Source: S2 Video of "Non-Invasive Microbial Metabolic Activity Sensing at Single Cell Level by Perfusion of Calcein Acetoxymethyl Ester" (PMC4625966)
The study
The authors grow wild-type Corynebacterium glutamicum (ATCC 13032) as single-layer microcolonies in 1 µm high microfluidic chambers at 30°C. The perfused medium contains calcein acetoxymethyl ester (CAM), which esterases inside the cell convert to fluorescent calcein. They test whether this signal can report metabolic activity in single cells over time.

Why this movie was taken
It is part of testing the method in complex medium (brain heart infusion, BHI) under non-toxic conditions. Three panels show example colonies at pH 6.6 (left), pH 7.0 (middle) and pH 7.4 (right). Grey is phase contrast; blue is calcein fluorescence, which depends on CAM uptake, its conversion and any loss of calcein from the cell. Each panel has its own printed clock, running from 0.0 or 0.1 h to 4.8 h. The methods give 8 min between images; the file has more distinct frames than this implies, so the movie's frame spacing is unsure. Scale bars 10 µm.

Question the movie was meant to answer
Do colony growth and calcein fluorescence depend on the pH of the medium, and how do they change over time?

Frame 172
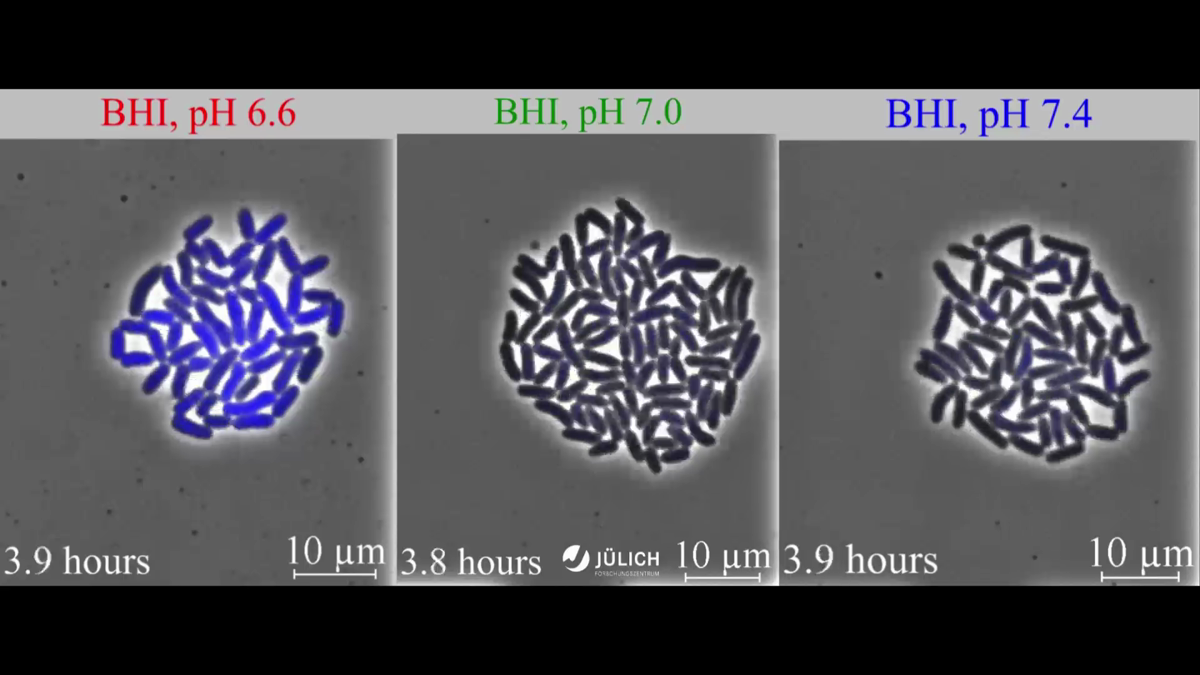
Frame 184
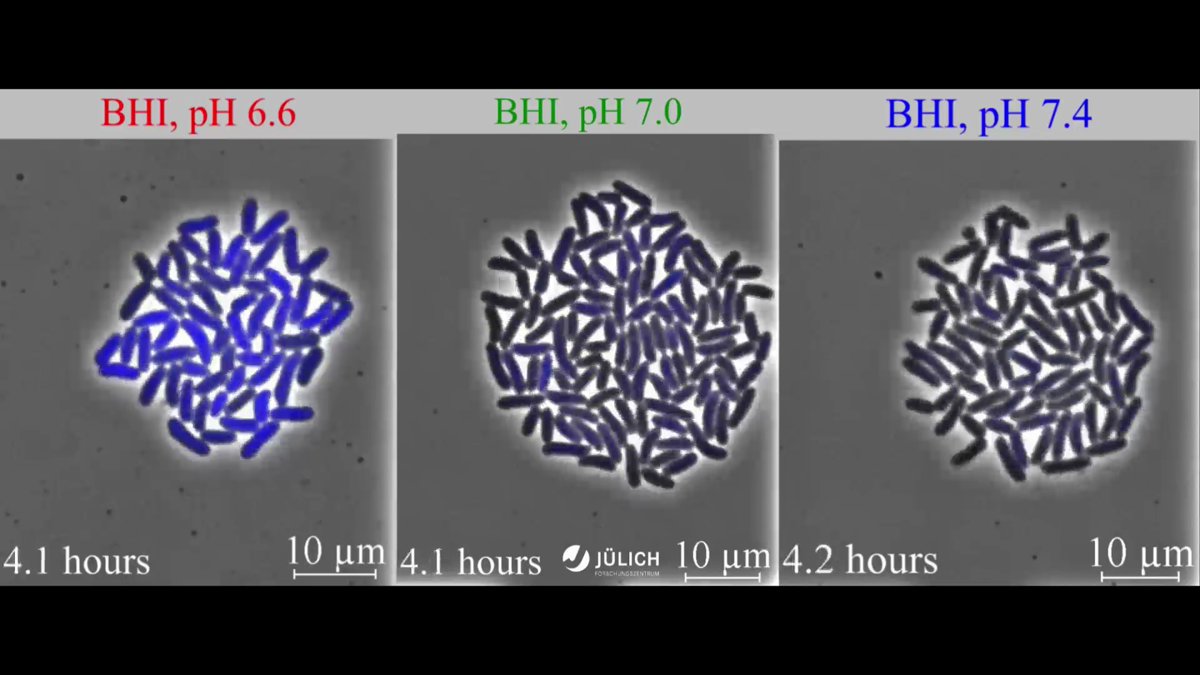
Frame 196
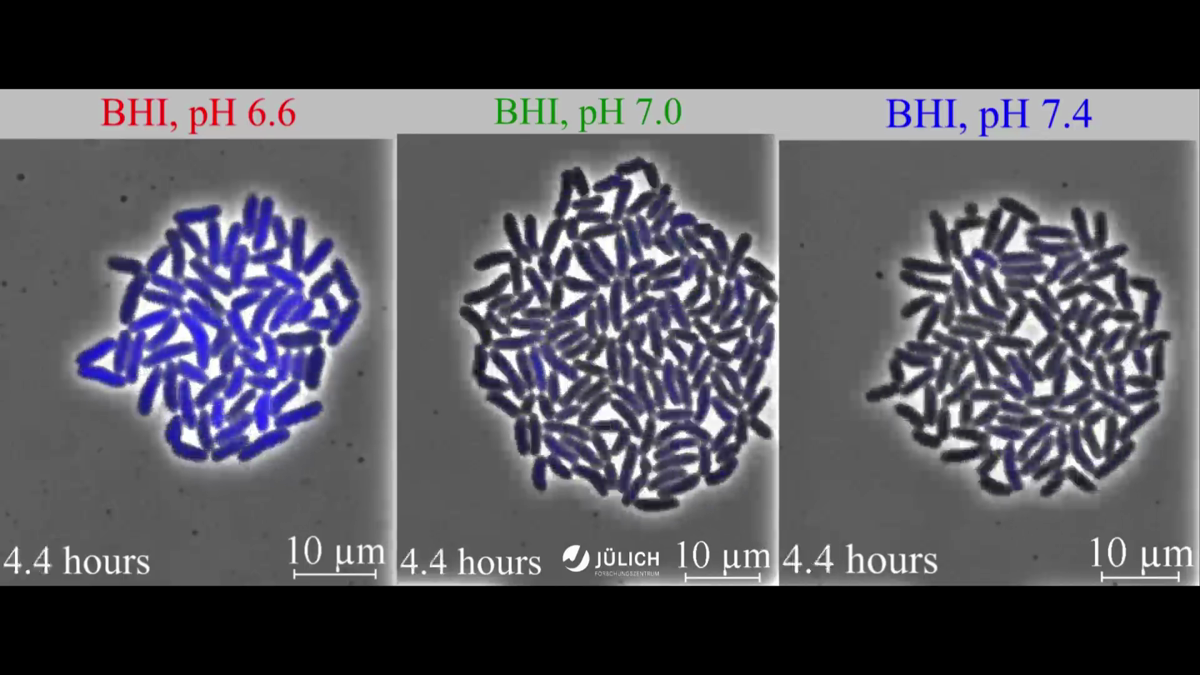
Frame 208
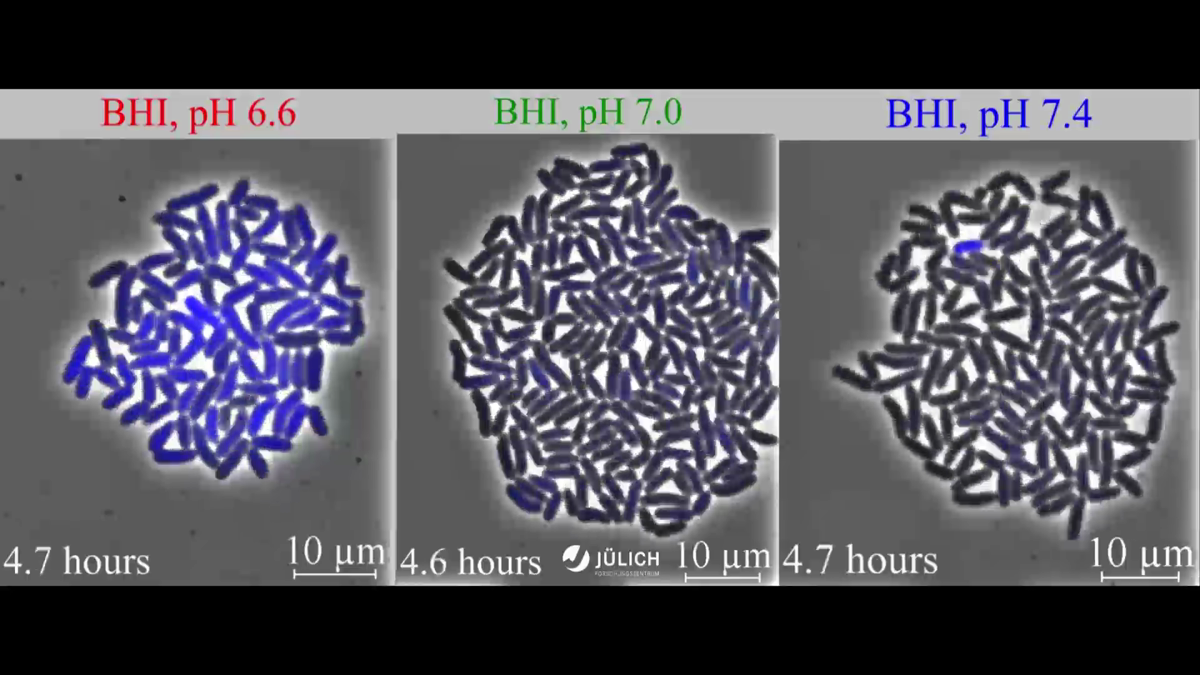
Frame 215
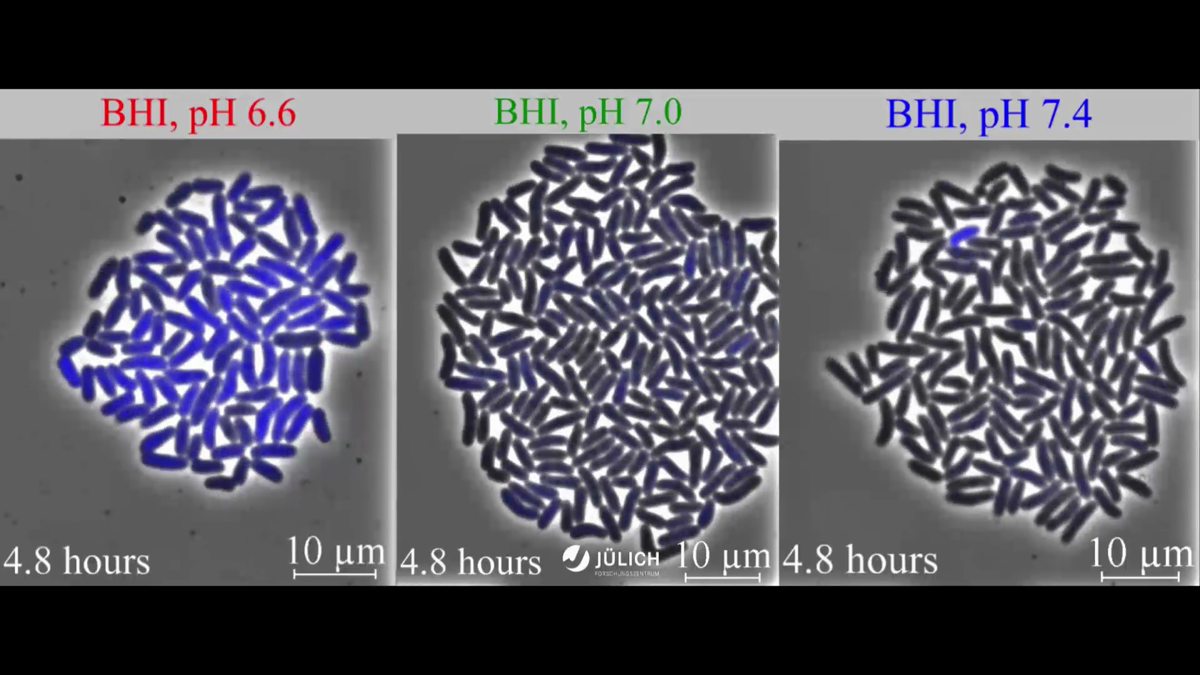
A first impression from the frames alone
One cell fills with calcein while nearly all its kin remain almost dark. Seen: this rod is at most slightly brighter than its neighbours at 4.3 to 4.4 h. It stands out sharply by about 4.6 h and stays bright to 4.8 h without visibly dividing, while neighbours snap and rotate it. Known: cells in one medium layer share CAM supply, and calcein is retained unless exported or leaked; tolerant C. glutamicum cells with reduced metabolism were reported to be intensely calcein-fluorescent [PMC5007472]. Inference: the cell probably changed its own balance, through failed export (energy loss or pump failure), a more CAM-permeable envelope that still retains calcein, or growth arrest that removes dilution. Arrest alone looks too slow for a rise within one or two images. This may be a spontaneous rare state without drug treatment, in which the supposed activity dye reports the opposite of vigour.

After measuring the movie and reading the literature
One newborn bacterium suddenly fills with dye
In one well-fed bacterial colony, 1 newly divided cell among about 95 to 115 measured became far brighter with a dye than all the others within one image interval of about 8 minutes; why is untested, and the same group has already shown similar bright cells after starvation and drug treatment.

What cannot be tested here comes first: no raw fluorescence, washout, propidium iodide or potential dye exists for this cell, and only three images follow its onset. The one mechanistic check possible, a rate comparison, speaks against the simplest cause.

The event itself is real. In the pH 7.4 panel, 1 rod of 93 measured cores stands 30 robust deviations above the rest at about 4.6 h (185 against a median of 11) and is still 171 at the end, while no other core exceeds 44. One image earlier it was 57, already the bluest core, and one arm of a V-shaped pair. Each image is held for about six frames, so the jump took one interval of about 8 min. The signal fills an intact dark rod and turns with it. The sister looks ordinary by eye.

The size of the jump is uncertain. The display is near its ceiling and offset; one scale makes it at least 19 AU, the pH 7.4 panel's own scale about 44 AU. The cell lengthened 10-14% in its first bright interval and then barely, so arrest is neither shown nor excluded.

Movie S9 holds the nearest parallel: after iron re-supply one daughter brightens one or two images after birth, does not divide to the end, and its sister stays dark. It differs in rising over about an hour, and its brightness later falls and recovers. Fig 8B/E may show that same cell, so I count one case. S12 contains many bright cells after carbon starvation. S1, S3 and S4 held only weaker outliers, but those screens were weak, and S1's BHI panel appears to repeat an S2 colony.

The paper already says that non-growing viable cells are brightest and proposes energy-dependent export; a later paper reports bright, propidium-negative cells under antibiotics. Thus the idea that this dye can mark reduced vigour is in print. Reduced export remains my leading inference, at about even odds. Normal conversion gives about 10 AU in 8 min in fresh CGXII cells, less than the step seen, so extra CAM entry is a serious rival. Loss of growth dilution is far too slow, and death is unlikely because dead or lysed cells lose calcein in both papers.

What remains new is narrow: 1 such cell in 1 of 3 colonies in unstressed rich medium. I call it a new case of a known kind.

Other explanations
1. Raised CAM entry (envelope change) with calcein retained, alone or mainly: about 0.33. For: step faster than normal conversion, onset just after division. Against: no envelope probe; retention with higher entry is assumed.
2. Dying or permeable cell, or blue autofluorescence/medium binding in the 340-380/435-485 nm filter: about 0.10. Against: intact rod; lysed or PI-positive cells lose calcein in both papers. No dye-free control seen.
3. Raised esterase activity, internal pH or focus: about 0.05. Untested; neighbours unchanged.
4. Growth arrest removing dilution only: under 0.03. At 1.0/h, 8 min of dilution is about 14%, and the cell lengthened.
5. Particle, ghost, codec or splice artefact: under 0.02; signal turns with the rod.

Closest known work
Nearest: PMC4625966 (opened, source). Same organism, dye and device; S9/Fig 8B show post-birth brightening. Differs: CGXII after starvation, slower rise, hours of follow-up. Left as new: 1 such cell in unstressed BHI, with a faster rise.
PMC5007472 (passages read): antibiotic-treated C. glutamicum forms PI-negative, intensely calcein-bright, non-growing cells, contrasted with untreated cells. Differs: drug; its supplement and figures were not seen, so bright cells in untreated culture are not excluded.
PMC8716142 (passages read): E. coli hipA-induced persisters have lower efflux and membrane potential and accumulate ethidium. Different organism, dye, trigger.
PMC7716392, PMC6173762 (search listings only): dormant mycobacteria under optimal growth; CGP3 prophage induction in a subpopulation. Leads only.

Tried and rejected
Particle or ghost: rejected, signal turns with the rod. 25 file frames as 25 time points: rejected, five images. Growth arrest as shown: rejected. Display fold taken at face value: rejected (clipping, offset, two disagreeing scales). First S3/S4 outlier screen failed on thresholds and was redone with S9 as positive control; that screen still missed the S9 cell in several images, while a direct blue mask tracked it after onset. A numeric trace of the sister and single-neighbour elongation in S2 were not measured. Searches gave no unstressed match.

